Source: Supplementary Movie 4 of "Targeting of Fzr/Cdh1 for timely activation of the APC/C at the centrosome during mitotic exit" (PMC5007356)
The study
The authors examine how the ubiquitin ligase APC/C and its activator Fzr relate to the centrosome in Drosophila cells and tissues, including neuroblasts (neural stem cells) of the third-instar larval brain. They work with Spd2, a known core centrosome component, and with versions of it altered in the KEN-box and D-box motifs, which are sequences that APC/C activators can recognise.

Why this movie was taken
It checks a mutant version of Spd2. The neuroblast is from a spd2-null larva carrying a transgene for RFP-Spd2-DK (KEN-box and D-boxes mutated; red). Tubulin-GFP (green) labels microtubules and is used to follow mitosis. A companion movie shows RFP-Spd2-WT. Single panel, live spinning-disk confocal imaging of slightly squashed larval brain tissue. Clock in min:s, from -05:00 to 22:40, about 20 s per frame (worked out from the clock); the event used as time zero is not stated for this movie. Scale bar 5 µm.

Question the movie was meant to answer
How does mitosis proceed in a neuroblast whose only Spd2 is the DK mutant form, and where is that protein seen?

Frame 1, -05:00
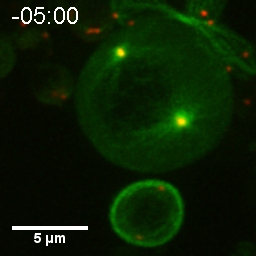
This neuroblast, a neural stem cell about 10 µm across, is preparing to divide. Neuroblasts normally divide asymmetrically, renewing themselves and budding off a small ganglion mother cell. Before division, each centrosome matures: Spd2, together with Cnn, builds a pericentriolar scaffold around the centrioles that recruits γ-tubulin and nucleates microtubules. APC/C later drives mitotic exit by marking proteins for destruction, and its activators, including Fzr, can recognise KEN- and D-boxes. Here the only Spd2 lacks those motifs, so the cell tests whether they are needed for Spd2 to reach centrosomes, build a spindle and complete division.

The cell is probably in late prophase. Its two centrosomes sit about 6 µm apart on opposite sides of a tubulin-poor region, most likely the nucleus with its envelope still excluding tubulin. Microtubules radiate from both centrosomes and skirt that region, with no spindle inside it yet. RFP-Spd2-DK is concentrated at the core of both asters, so the mutations do not prevent centrosome loading, and these centrosomes can organise microtubules. The small neighbour below has only two faint Spd2 spots and a rim of tubulin without asters, consistent with a non-mitotic cell, where centrosomes usually carry little pericentriolar material.

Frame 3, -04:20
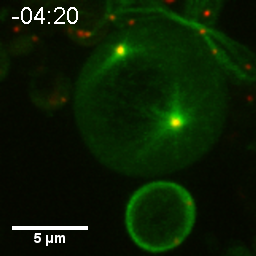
The neuroblast's lower aster is remodelling while the nucleus stays closed, so the cell is still in prophase. At -05:00 the aster's fibres mostly swept around the edge of the nuclear region; by -04:20 short bundles also point toward it and probably lie on or over its surface. Dynamic instability can reshape an aster this much in 40 s, as microtubules shrink and regrow in new directions. The nuclear region holds only about half to 0.6 of the cytoplasm's tubulin signal, so the envelope still keeps tubulin and spindle assembly factors out, and growing ends cannot yet search for kinetochores.

The centrosomes remain about 6 µm apart, so the poles seem largely positioned before a spindle forms. Both keep compact Spd2-DK cores, with no sign of the mutant protein dispersing as the asters remodel. The neighbour still has no asters; its Spd2 spots have shifted around its rim, probably because this loose cell is rolling.

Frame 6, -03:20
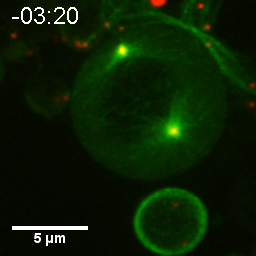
The neuroblast is still in prophase, and its nucleus still keeps tubulin out a minute later. The interior is as tubulin-poor as before, and fibres from the upper centrosome arc along a clear nuclear edge. The lower aster's inward fibres change from moment to moment, as expected from dynamic instability at or over an intact nuclear surface. While tubulin and spindle assembly factors stay outside, the asters can turn over and press on the nucleus but cannot build a spindle within it.

The centrosomes are about 6.3 µm apart, a gain too small to count as clear further separation. Spd2-DK remains compact at both, so the mutant scaffold keeps supporting robust asters as entry into mitosis approaches.

The neighbour's two spots have moved from its tubulin rim to overlie its interior, again probably because the cell is rolling; it still forms no asters.

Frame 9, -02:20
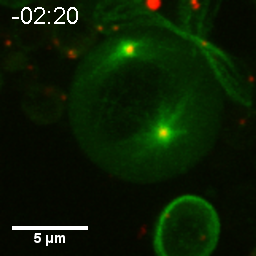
The centrosome pair is turning within the neuroblast while the cell remains in prophase. Over this minute the upper centrosome moves steadily one way and the lower one the other, rotating the line between them by about 10°, more than the cell outline shifts. Motors at the nuclear surface or cortex could pull the asters around the nucleus, but the whole cell rolling in the loose squash would look similar. Known neuroblasts set their division axis by aligning the spindle with cortical polarity; whether this turn contributes cannot be judged without a polarity marker.

The centrosomes are now about 5.9 µm apart, so the slight gain at -03:20 was not continued separation. Microtubules still arc over the tubulin-poor nucleus, with no spindle inside, so the barrier appears largely intact. The lower aster has extended new bundles toward the side of the nucleus and the cortex, consistent with continuing microtubule turnover. Spd2-DK stays compact at both centrosomes as they move.

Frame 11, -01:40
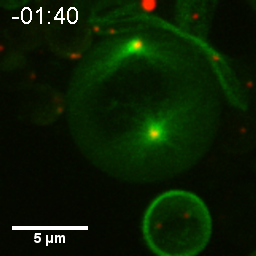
The neuroblast's centrosome pair keeps turning, and faster: the axis swings about another 11° in 40 s, against about 10° over the previous minute. The two centrosomes move in opposite directions by similar amounts and stay about 5.9 µm apart, while the cell outline barely shifts. This is a rotation of a stable pair, not drift or further separation. Dynein pulling on astral microtubules from the cortex or nuclear surface could do this, but rolling of the whole round cell still fits.

The asters remodel as they turn. The upper one now bends around the nucleus as a cap, with its strongest bundle along one side, whereas the lower one has lost its longest side bundles and is more evenly radial. Faint fibres over the nuclear region could lie on its surface. The region remains tubulin-poor with no spindle, so the cell is probably still in prophase. Spd2-DK stays compact at both centrosomes.

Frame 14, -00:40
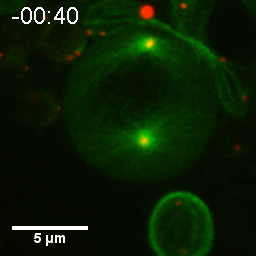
The neuroblast is still in prophase and its centrosome pair keeps turning, by about 14° over this minute, so the rotation is sustained but no longer accelerating. The two Spd2-DK spots also move steadily apart, from about 5.9 to 6.4 µm, mostly because the lower one shifts away from the nucleus toward the cortex. Cortical dynein pulling on astral microtubules could produce both movements. However, the pair measured about 6.3 µm at -03:20, so tilting of its axis into the imaging plane as the cell rolls could explain the gain.

The upper aster's one-sided bundle has weakened, and its fibres now drape over both shoulders of the nucleus. The lower aster briefly sent fibres over the nuclear side, but these faded, as expected from dynamic microtubules probing or crossing the nuclear surface. The nucleus still excludes tubulin and has no spindle within it, so the envelope barrier probably still holds. Spd2-DK remains compact at both centrosomes.

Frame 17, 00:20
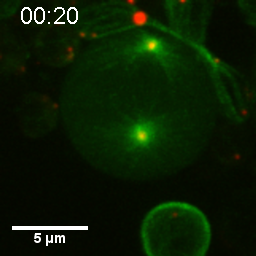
The neuroblast's nuclear envelope is losing its barrier, so the cell is leaving prophase and entering prometaphase. The nucleus still excludes tubulin at -00:20, its contrast with the cytoplasm drops by 00:00, and by 00:20 tubulin fills most of it, leaving only a slightly darker patch near the upper centrosome. Such a broad, lasting rise fits soluble tubulin entering the nucleus, unlike the passing fibres over it earlier. Clock zero therefore probably marks envelope breakdown. In other Drosophila cells, the envelope first becomes leaky near the poles while remnants persist around the spindle; whether that happens here is not resolved.

Fibres from the upper aster now point into the former nucleus, and the lower one sends short fibres inward, probably beginning to search for kinetochores. The centrosomes draw together from about 6.4 to 6.0 µm, perhaps as the nucleus resists them less, though tilt could contribute. Their rotation has slowed, with a slight reversal at the end. Spd2-DK stays compact at both, so it supports mitotic entry.

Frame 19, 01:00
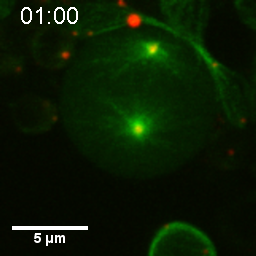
The neuroblast is in early prometaphase: its asters are reaching into the former nuclear space, but they have not yet joined into a bipolar spindle. Tubulin still fills most of that space, so the loss of the barrier is lasting. By 01:00 the lower aster has sent a straight bundle obliquely into it, while the upper aster's fibres still curve around its near side, perhaps following envelope remnants or chromosomes.

The centrosomes keep drawing together, from about 6.0 to 5.4 µm, with most of the shortening in the first 20 s, when both move inward; the lower one then moves slightly further. With the nucleus no longer holding them apart, inward pulls from minus-end motors such as Ncd, or from newly captured kinetochores, could outweigh outward forces. Tilt could add to the shortening, and no kinetochores are marked. The axis turns only about 4°, resuming its earlier direction, so the small reversal was not sustained.

Spd2-DK stays compact at both poles, so the mutant scaffold holds as spindle assembly begins.

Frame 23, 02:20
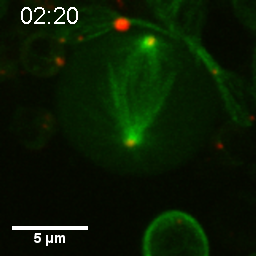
The neuroblast has built a bipolar spindle, moving from two separate asters to linked half-spindles in about a minute. The lower aster leads: at 01:20 it still has just one long inward bundle, but by 01:40 it sends a fan of fibres across the former nuclear space. The upper aster follows at 02:00, and by 02:20 fibres from both enclose a dimmer core, probably holding chromosomes. Outward astral fibres fade as inward bundles strengthen, so microtubules are probably being stabilised by kinetochores, chromatin and antiparallel crosslinking.

The poles' approach stops at about 5.3 µm and reverses; they spread to about 6.7 µm, perhaps as Kinesin-5 slides overlapping microtubules apart, though cortical pulling could help. Their axis barely turns now. The lower half's outer bundles splay wide without reaching the opposite pole, so this is still probably prometaphase, without evidence of chromosome alignment.

Spd2-DK stays compact at both pole tips, so spindle assembly does not require its KEN- and D-boxes. Its signal nevertheless drops by about a sixth at the upper pole and a quarter at the lower, so the centrosomes are starting to lose Spd2 as the spindle takes over from the asters.

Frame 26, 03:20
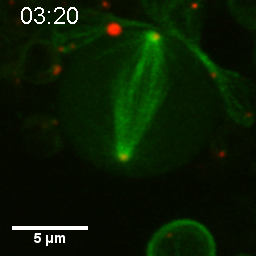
The neuroblast's two half-spindles have joined into one elongated, compact spindle, so it is probably in late prometaphase. Bundles that splayed from the lower pole now converge on the opposite pole: the join is mostly made by 02:40, and the spindle's middle then narrows and sharpens. Crosslinking and sliding of antiparallel microtubules, with kinetochore capture organising the bundles, probably account for this. The narrow tubulin-poor slits between them may hold chromosomes, but alignment cannot be judged without a chromatin marker.

The poles move from about 6.7 to 8.1 µm apart, gaining most in the first 20 s and then slowing. The lower pole moves farther than the upper, which already sits close to the cortex. Sliding by Kinesin-5 fits the lengthening, and cortical pulling on the faint remaining astral fibres could add to it. The continuous midzone bundles argue against anaphase.

The centrosomes keep losing Spd2-DK, by about 30% at the upper pole and nearly 20% at the lower in this minute. Both poles remain in focus and Spd2 spots in other cells keep their brightness, so bleaching does not explain it. In fly embryos, centrosomal Spd2 likewise passes its peak and declines around mitotic entry (PMC9156973). Enough remains to keep both poles focused.

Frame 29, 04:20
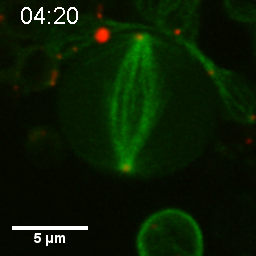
The neuroblast's spindle lengthens more slowly now as its microtubules organise into discrete bundles, so the cell is probably in late prometaphase or approaching metaphase. The poles spread from about 8.1 to 8.4 µm in the first 20 s, then by less than 0.1 µm per 20 s, to about 8.6 µm. Outward sliding and cortical pulling probably now only slightly exceed inward forces, and both poles lie close to the cortex. Between them, broad bands resolve into several bowed bundles separated by dim slits, consistent with maturing kinetochore fibres, though none is marked. No midzone gap opens, so anaphase has not begun.

The spindle axis turns by about 9°, mostly in the first 20 s, as the upper pole slides along the cortex. Dynein pulling on its remaining astral fibres could do this, but rolling of the cell is not excluded. Spd2-DK keeps falling at both poles together, by roughly a fifth over the minute, to less than half its level at envelope breakdown. The matched loss points to pericentriolar material leaving both centrosomes rather than one pole tilting out of focus. Because it precedes anaphase and the protein lacks its KEN- and D-boxes, destruction through those motifs cannot explain it.

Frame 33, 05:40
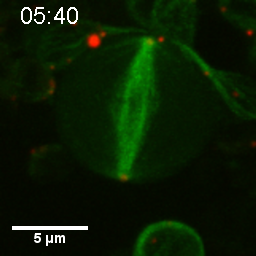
The neuroblast's spindle is narrowing and still slowly lengthening, so the cell is probably at or near metaphase. The several bowed bundles of 04:20 draw together by 05:20 into two thick ones flanking a central slit, and the tubulin near the upper pole becomes denser. Crosslinking of bundles under tension could cause this, although a roll of the spindle about its long axis would also change how many are visible. The poles separate gradually from about 8.6 to 9.0 µm. No midzone gap opens, and anaphase is not evident.

The upper Spd2-DK spot switches from one side of the microtubule focus to the other before realigning, perhaps because the centrosome pivots on the pole as its astral fibres tug along the cortex. Spd2-DK stays at both poles while its decline slows, to about a third of the level at envelope breakdown, so a smaller, more stable centrosomal pool seems to remain as the spindle matures. The extra spot beside the upper pole belongs outside the neuroblast, having drifted in along its border.

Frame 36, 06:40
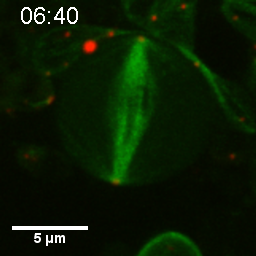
The neuroblast's spindle is still lengthening slowly and becoming unequal along its length, probably in metaphase. By 06:20 tubulin has condensed into a dense cone over roughly the upper third, while the lower part remains two bundles split by a dim slit; this difference persists at 06:40. More microtubule growth or tighter crosslinking on one side could explain it, and neuroblasts are known to build unequal half-spindles, mostly in anaphase. A spindle rolling or tilting through the optical section would look similar, and cell polarity is unmarked.

The poles separate steadily from about 9.1 to 9.5 µm, so outward sliding or cortical pulling still slightly outweighs inward forces. Bundles still cross the middle, so anaphase is not evident. The axis tips about 4° by 06:00 and then returns, a rocking that fits fluctuating astral tugs or whole-cell movement.

Spd2-DK remains at both poles, its lower focus now flattened against the cortex. The extra spot passes the upper pole and moves away beyond the neuroblast, supporting its assignment to a neighbour.

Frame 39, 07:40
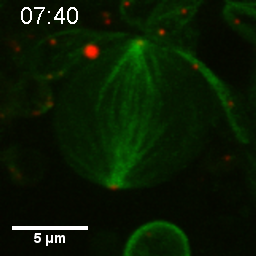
The neuroblast is probably entering anaphase: the compact spindle loosens as its thick bundles break down. Between 07:00 and 07:20 the two main bundles resolve into finer strands, the middle dims, and the dense cone at the upper pole shortens. The last 20 s bring the abrupt step, when dense tubulin retreats toward both poles and thin fibres bow outward, widening the spindle from about 3 to 4 µm. Shortening kinetochore fibres and remaining interpolar microtubules would produce this, after APC/C, in other work activated by Fzy (Cdc20), releases sister chromatids. Chromosomes are unmarked, so their separation is inferred. Rolling or refocusing is less likely, because both poles stay visible while both halves change together.

The poles remain about 9.5–9.7 µm apart, so marked spindle elongation has not begun. The upper cone has gone, so the inequality noted at 06:40 was not a lasting size difference. Spd2-DK persists at both poles, showing that the mutant protein still marks the centrosomes at this transition.

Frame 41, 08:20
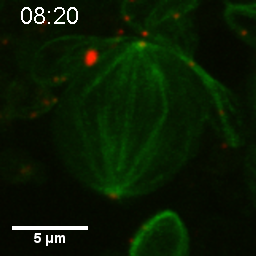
The neuroblast is progressing through anaphase, and its spindle has begun to elongate. The poles separate from about 9.6 to 9.8 µm by 08:00, then to 10.1 µm by 08:20. Nearly all of this comes from the lower pole, which carries the cortex outward with it. Kinesin-driven sliding of antiparallel microtubules could push the poles apart, and cortical dynein could pull them.

Dense tubulin at both poles shrinks to small foci while the remaining fibres bow outward, widening the spindle from about 4 to nearly 6 µm. Shortening kinetochore fibres would remove the polar density, and separating chromatids, here unmarked, could occupy the dim spaces between fibres and splay the interpolar bundles. This sustained, symmetric change strengthens the anaphase reading over a roll or focus shift. Faint fibres now also sweep from the lower pole along the cortex, perhaps as falling Cdk1 activity favours astral growth.

No furrow or compact midzone is visible yet. Spd2-DK remains at both poles, so the mutant form does not prevent anaphase onset.

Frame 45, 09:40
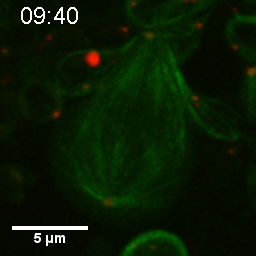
The neuroblast is in anaphase B, and its cortex is becoming unequal along the division axis. The poles separate steadily, from about 10.1 to 11.3 µm, at roughly 0.3 µm per 20 s. Both now move outward by similar amounts, whereas earlier the lower pole did nearly all the work. Midzone sliding, with cortical dynein assisting, fits this.

From 09:20 the upper end of the cell tapers and its flanks draw inward while the lower end stays round, giving a pear shape by 09:40. Unequal cortical myosin contraction, known in dividing neuroblasts, could produce this and would make the upper end the probable ganglion mother cell side, but pressing neighbours could also mould it. No discrete furrow or compact midzone is visible yet.

Microtubules gather into converging bundles in the tapering half, while long continuous fibres fade across the middle and lower half. Lower astral fibres hug the cortex. Spd2-DK remains at both poles, dimmer at the upper one, where loss from the centrosome and a focus change cannot be told apart.

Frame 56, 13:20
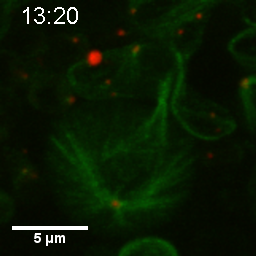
The neuroblast is in cytokinesis, dividing unequally. The antiparallel midzone microtubules gather into two bundles by 11:00, then are pressed together between 11:40 and 12:40 into one narrow, midbody-like waist, as expected when an actomyosin ring, unmarked here, constricts around a crosslinked midzone. The waist sits against one flank and a dark cleft reaches it from the other, so ingression is probably lopsided. It lies about 7.5 µm from the lower pole but less than 4 µm from the upper one, strengthening the view that the upper daughter is the ganglion mother cell. Abscission is not evident.

The poles peak near 11.7 µm apart at 10:20–11:00, then close to about 10.2 µm, mostly as the upper centrosome moves inward. The lower centrosome grows a broad aster around a tubulin-poor space, probably the reforming nucleus; the upper has few fibres in focus.

The lower centrosome also regains Spd2-DK, by about a third since 09:40, as its aster expands, so it is probably reloading pericentriolar material. In other work the neuroblast's retained centrosome keeps this material and its microtubules after mitosis (PMC10074082). The upper signal dips near 11:00 and recovers by 13:20, which a focus change during its move could explain.

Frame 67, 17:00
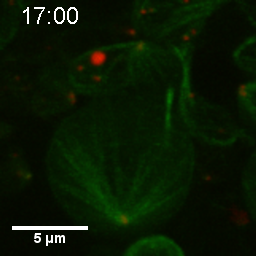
The neuroblast is in late cytokinesis or telophase, compacting the remains of its spindle into a midbody-like bridge. At 13:20 and 14:00 the waist still frays into splayed fibres on the neuroblast side. These are drawn in or lost by 15:00, and from 15:40 a straight rod about 2.5 µm long persists against one flank. Continued ring constriction, loss of uncrosslinked microtubules and bundling of antiparallel ones would explain this. The rod is still intact at 17:00, so abscission is not evident.

The larger daughter rounds to nearly 10 µm across. Its centrosome moves with the far cortex, widening the centrosome spacing from about 10.2 to 11.4 µm; cell rounding explains this more readily than renewed spindle sliding. Its aster persists as a fan around the probable nuclear space, while the upper centrosome gains a faint fan from about 15:40.

Spd2-DK stays on both centrosomes but looks dimmer at the upper one. Unequal loss of pericentriolar material is known in neuroblasts, but focus or bleaching could contribute.

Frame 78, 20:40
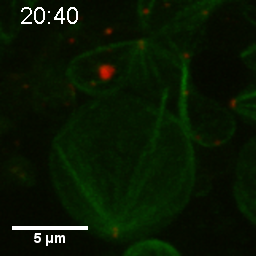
The two daughters are still joined by a microtubule bridge while they settle into interphase-like arrays, so division is nearly complete. The rod's outer end stays near the small daughter, but its inner end tilts into the neuroblast and lengthens. By 20:00–20:40 a fainter strand links it toward the neuroblast centrosome. The rod dims as it extends, probably because midzone microtubules are unbundling or depolymerising. It still crosses the neuroblast's now clearer rim, so abscission is not evident.

The neuroblast's broad aster thins to one strong flank bundle plus that strand, while the small daughter's faint fan sharpens into a few fibres. The centrosomes move from about 11.4 to 12.4 µm apart, mostly because the lower one shifts with the cortex.

Spd2-DK now dims at the neuroblast centrosome too, consistent with post-mitotic shedding of pericentriolar material, though bleaching could contribute. Both spots become elongated or doubled, probably as centrioles disengage. Thus the mutant's centrosomal signal can decline without KEN- and D-boxes, but this does not measure its degradation.

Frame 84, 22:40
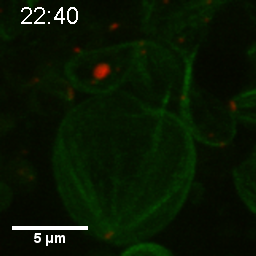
The daughters are remodelling their microtubules and centrosomes for interphase while a remnant of the bridge still joins them. The strand from the bridge to the neuroblast centrosome fades, leaving a short rod crossing the sharper rim between the cells by 22:40. Midzone microtubules are probably depolymerising outside the stable core. The rod is unbroken, so abscission is not seen.

The neuroblast's straight flank bundle dims and bows along the cortex as a second bundle grows along the opposite flank from about 21:00, so the thinning noted at 20:40 was redistribution, not simple aster loss. Both bundles probably curve around the reformed nucleus.

In the small daughter, the paired Spd2-DK spots move from about 0.3 to 0.6 µm apart, strengthening the case for centriole disengagement, while its microtubule fan blurs. The neuroblast centrosome is also a pair, about 0.4 µm apart until 21:40; it turns and then appears as one elongated spot, so its two spots have not clearly moved farther apart. Weak Spd2-DK remains at both, so the mutant protein supported mitosis through late cytokinesis; normal timing needs the wild-type comparison.

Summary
This neural stem cell divides unequally using centrosomes whose only Spd2 is the DK form. In prophase (-05:00 to -00:20), both centrosomes carry compact Spd2-DK and strong asters while the nucleus excludes tubulin. Tubulin floods the nucleus by 00:20, so its envelope has lost its barrier. The asters then search inward and form a bipolar spindle by 02:20, which joins and lengthens to about 9.4 µm by 06:40, probably in metaphase. As it forms, both centrosomes lose most of their Spd2-DK: the signal falls to less than half between 00:20 and 04:20 and to about 30% by 08:20. Around 07:20–07:40 the dense bundles break down toward the poles, suggesting that kinetochore fibres shorten as anaphase begins. The poles then separate to about 11.7 µm by 10:20–11:00, probably through midzone sliding and cortical pulling. The cell becomes pear-shaped by 09:40, and the midzone is squeezed into a narrow waist by 12:40, nearer the upper pole. A large daughter, probably the renewed neuroblast, and a smaller one then rebuild interphase-like arrays. A bridge remnant persists at 22:40, so abscission is not seen. Chromosomes, actomyosin and polarity are unmarked, so those steps are inferred.

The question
The movie answers the question clearly for this one cell, but only partly in general. With Spd2-DK as its only Spd2, the neuroblast builds asters (-05:00, -00:40) and a bipolar spindle (04:20), enters anaphase (08:20) and cleaves unequally (13:20–22:40). Spd2-DK stays at both centrosomes throughout, but strongest in prophase; it falls during spindle assembly, partly recovers at the large daughter's centrosome by 13:20, and fades again after 17:00. It also marks spots in neighbouring cells, including some without asters. The KEN-box and D-boxes are therefore not essential for centrosome loading or for division through late cytokinesis.

The single wild-type-Spd2 cell of the companion movie follows the same course: tubulin enters the nucleus around its clock zero, its spindle loosens at about 06:20–06:40, roughly a minute earlier than here, and its waist is narrow by about 12:00. One cell each cannot show whether that minute matters. Later work also finds that most neuroblasts rescued with the DK form divide normally, whereas this form accumulates about twofold in brain extracts and reduces the asymmetry of Spd2 and γ-tubulin between interphase centrosomes (PMC10074082). Consequences of these motifs may thus appear mainly after this movie ends. Dimming here does not measure degradation.

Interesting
1. The prophase centrosome pair turns by about 45° between -05:00 and -00:40, ending near the later spindle axis. It may be aligning with cortical polarity. I am confident of the turn but not its cause, because the cell may roll. Imaging Spd2 with aPKC or Pins and a cortical landmark, with and without dynein function, would test this.

2. Both centrosomes shed Spd2-DK from envelope breakdown onward, well before anaphase, while Spd2 spots in other cells and a bright reference body fade little. The wild-type cell shows a similar fall, so this is probably normal release from the pericentriolar scaffold rather than destruction through the mutated motifs. Afterwards the wild-type neuroblast centrosome roughly doubles its Spd2 as its aster grows, but the mutant one gains only about half. I am confident of the fall, much less of the weaker reloading, from one cell each. Three-dimensional imaging of many cells of both genotypes would test it.

3. After mitosis, the small daughter's Spd2-DK begins to fade from about 15:40 and doubles by about 18:20, reaching 0.6 µm apart by 22:40; the neuroblast's fades from about 17:00 and doubles from about 19:40, to about 0.4 µm. The small daughter's centrioles may disengage first. I am moderately sure of the splitting but less sure of the order, given focus changes. Three-dimensional imaging with a centriole marker would test it.

